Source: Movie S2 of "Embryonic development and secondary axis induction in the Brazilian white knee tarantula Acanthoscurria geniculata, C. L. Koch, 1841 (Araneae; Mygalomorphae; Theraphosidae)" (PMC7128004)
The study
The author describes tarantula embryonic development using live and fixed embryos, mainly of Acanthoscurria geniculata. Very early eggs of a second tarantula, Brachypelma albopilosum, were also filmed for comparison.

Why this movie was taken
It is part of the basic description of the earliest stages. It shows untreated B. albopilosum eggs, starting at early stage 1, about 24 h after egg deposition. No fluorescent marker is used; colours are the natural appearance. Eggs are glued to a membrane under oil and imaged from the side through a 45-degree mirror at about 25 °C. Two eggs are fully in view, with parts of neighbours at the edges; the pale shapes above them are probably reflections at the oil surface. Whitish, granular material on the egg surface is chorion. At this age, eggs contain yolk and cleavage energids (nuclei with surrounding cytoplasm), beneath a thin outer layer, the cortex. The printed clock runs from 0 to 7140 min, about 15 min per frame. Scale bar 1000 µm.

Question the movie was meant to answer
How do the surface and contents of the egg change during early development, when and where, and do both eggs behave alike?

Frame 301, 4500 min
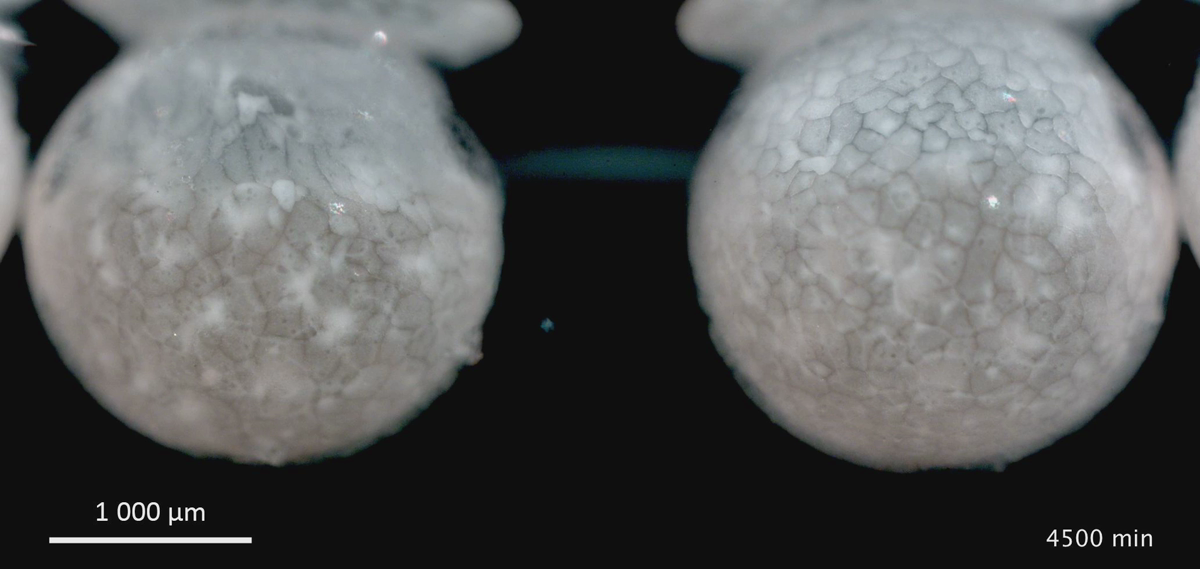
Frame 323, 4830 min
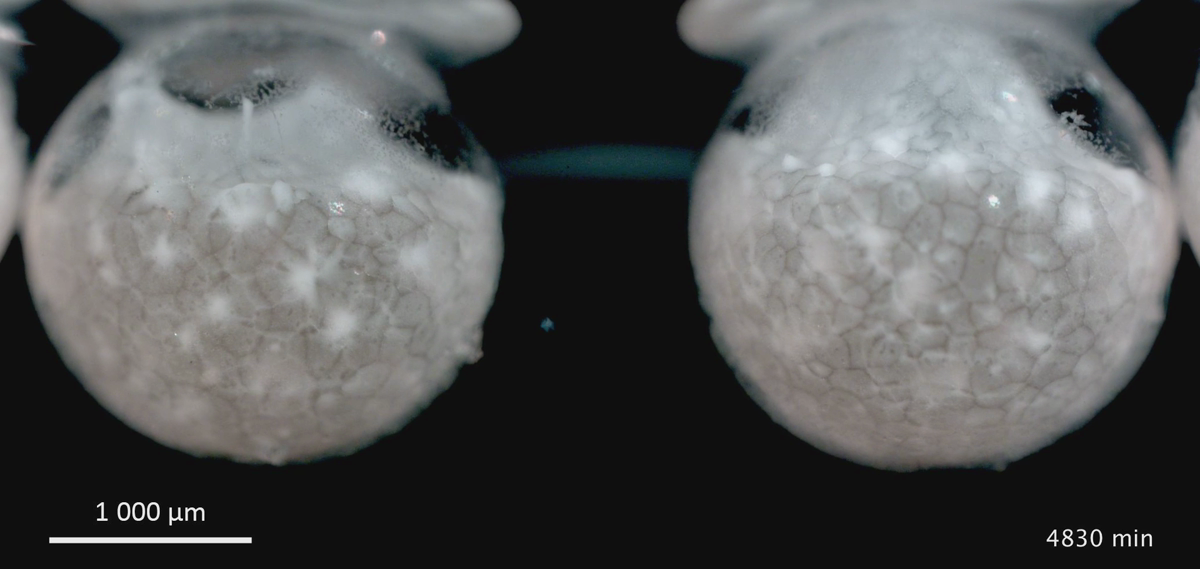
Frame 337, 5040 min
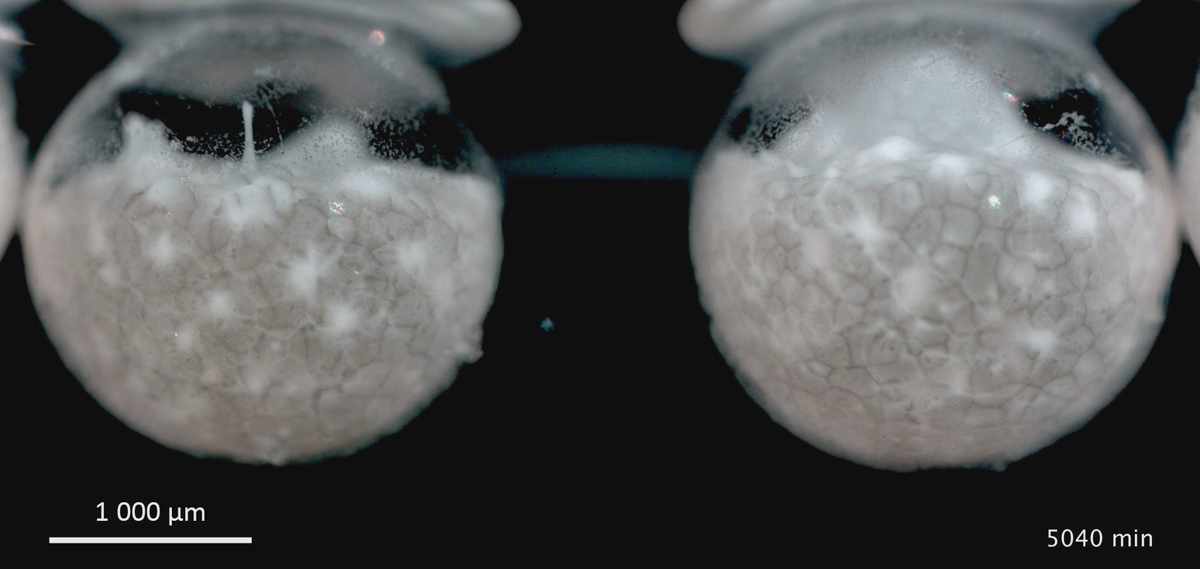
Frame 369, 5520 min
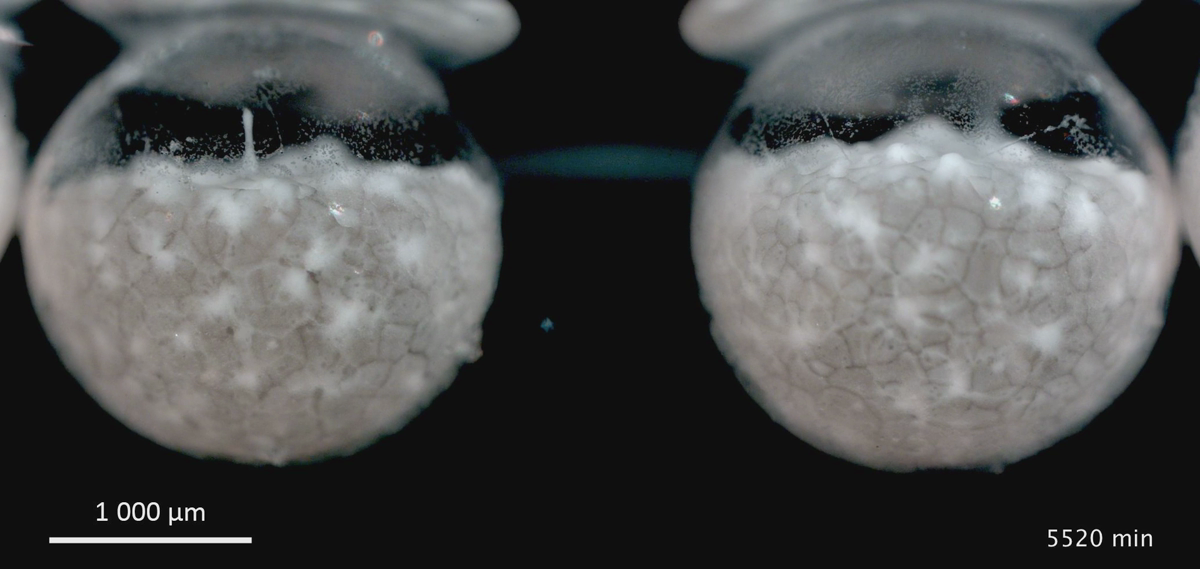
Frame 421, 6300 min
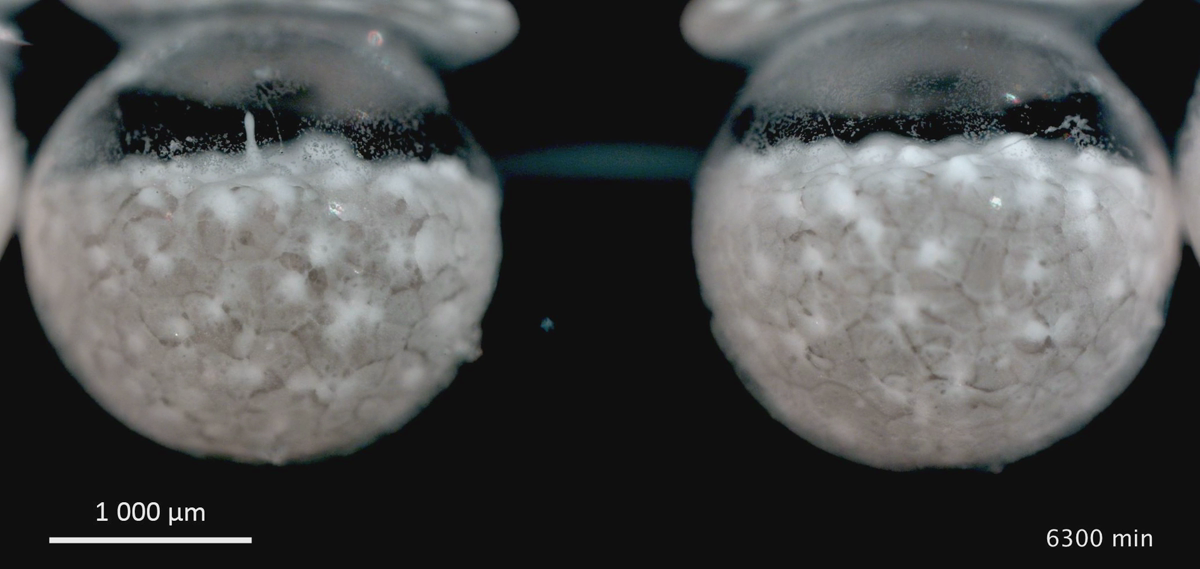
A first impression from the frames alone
One piece of cortex is drawn into a long tether that later shortens as the surface rises. Seen: a pale piece of a field becomes an upright strand from about 4500 min. It reaches about 300 µm, with its outer end nearly fixed, and falls to about 125 µm by the end, mainly because its base rises. It stays thin and fairly straight instead of buckling. Inference: the cortex sticks to the vitelline membrane at discrete points, and the strand can take up slack, perhaps by contracting or flowing back into the surface. The right egg shows no comparable strand.

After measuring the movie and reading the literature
Shrinking tarantula eggs can leave surface strands behind
In two of four tarantula eggs filmed from the side, a spot of the egg surface stayed behind as the egg shrank from its shell membrane, stretched into a pillar, and later shortened again.

No label, cut or unhandled-egg count exists for these strands, so what holds, moves and releases them is untested. What follows is what the films show.

When a tarantula egg enters stage 2 its surface pulls away from the vitelline membrane and a fluid space opens above the yolk. In the left Brachypelma egg of Movie S2 one small piece of surface does not follow. A pale piece of cortex below a dark hole narrows into an upright pillar at about frames 300-320. Its upper end stays level while the flanking surface sinks by 41 pixels in twelve frames. It reaches a projected 284 µm at frame 355, about 42 µm wide, and is 102 µm long at the last frame, straight throughout.

The first description needs one change: the outer end is not fixed over the whole period. It recedes about 110 µm, past membrane marks that hardly move. From peak length onwards recession of the tip gives about 38% of the loss and rise of the visible base 62%; part of the base rise may be blastomeres hiding it. Two measurements speak against a simple release: the tip is nearly still over frames 374-414 while the strand shortens, and it rises briefly near frame 454. A disturbance at frame 421/422 shifts the whole upper egg but changes length only from 189 to 182 µm.

A thick pillar occurs in two of four eggs filmed from the side, one of each species. In the right egg of S1 two points are drawn into strands as the surface sinks. One fills with pale material towards its top. Later its top falls, its reflection at the oil surface disappears, and it thickens, tilts and is absorbed. This complete sequence is seen once. The other two eggs show no thick pillar. S4 shows probable strands by damaged fields; S8 starts too late.

I favour local retention at the vitelline membrane with stretching during contraction, and more weakly later release at the outer end. A held tether taking up slack remains possible for S2. Damage may have set the site: the S2 pillar stands between two holes, slits open near the S1 site, and the author notes frequent handling damage.

The text, legends and Fig. 2 do not report such strands; the strands described run inward to energids. The supplementary PDF was not available. The nearest opened parallel is the Hechtian strand of plasmolysed plant cells. What is left as new is the occurrence in a few tarantula eggs.

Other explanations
1. The outer end stays held, perhaps by a transparent thread, and the strand takes up slack as its base rises (first reader). For: base rise is 62% of the loss and the only change over frames 374-414; the strand stays straight. Against: about 110 µm total tip recession and the clear fall of the top in S1. About 30% for S2; not for late S1.
2. Occlusion of the base by rising blastomeres. Cannot lower the tip. Likely a contributor; about 20% as main cause.
3. Damage product: a strip left between torn holes. For: a dark oval grows beside it from about frames 69-100, and it stands between two dark holes at 306-316; the author reports frequent handling damage; S4 rods lie mostly by damaged fields; dark slits open between fields near the S1 site at about frames 95-107. Against: no large hole like that of S2 is seen at the S1 site. About 60% that damage favoured the S2 strand; it is compatible with the best reading and damage does not by itself explain retention of the outer end.
4. Chorion or mounting fibre. Against: forms from cortex, changes size, is absorbed in S1. About 5%.
5. Inner energid-cortex strand. Against: this one stands outside the cortex in the fluid gap. About 7%.
6. Active outgrowth. Against: the upper end is at its height before the surface falls. The later filling in S1 could be active. About 7%.

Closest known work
Nearest opened paper: PMC4844282 (passages). Hechtian strands link a retracted plant protoplast to its wall and are incorporated as it re-expands. Same geometry and partly the same fate; differs in kingdom, size and osmotic cause. Left as new: such strands in tarantula eggs, in 2 of 4 eggs, with one complete rise and fall.
PMC7128004 (source, opened): inner energid strands and damage, not outer strands.
PMC4982120 (opened, passages): Parasteatoda contraction and perivitelline space; the passages returned mention no outer strand.
Abstract openings only: PMC7284614 (laser disruption of Hechtian strands), PMC9490332 and PMC13547755 (chick blastoderm adhesion to the vitelline membrane), PMC6794076 and PMC7645651 (Tribolium morphogenesis). Insect blastoderm attachment to the vitelline envelope is recalled from memory and untested here.
No spider or other arthropod report was found in nine literature searches.

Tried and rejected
Phase correlation was discarded: two boxes returned constant values. Template matching replaced it, using only templates with good correlation; those for the dot and lower blob failed, and the near-side glint template was unstable. The lower end in a check was capped at y=144, so a check used the flanking surface; the tip value at frame 322 in a check was a misdetection of membrane. Automatic top detection and area in S1 were confounded by membrane texture; only the y=105 width and the images are used. Thick pillars were sought and not found in the S2 right egg and the S1 left egg.

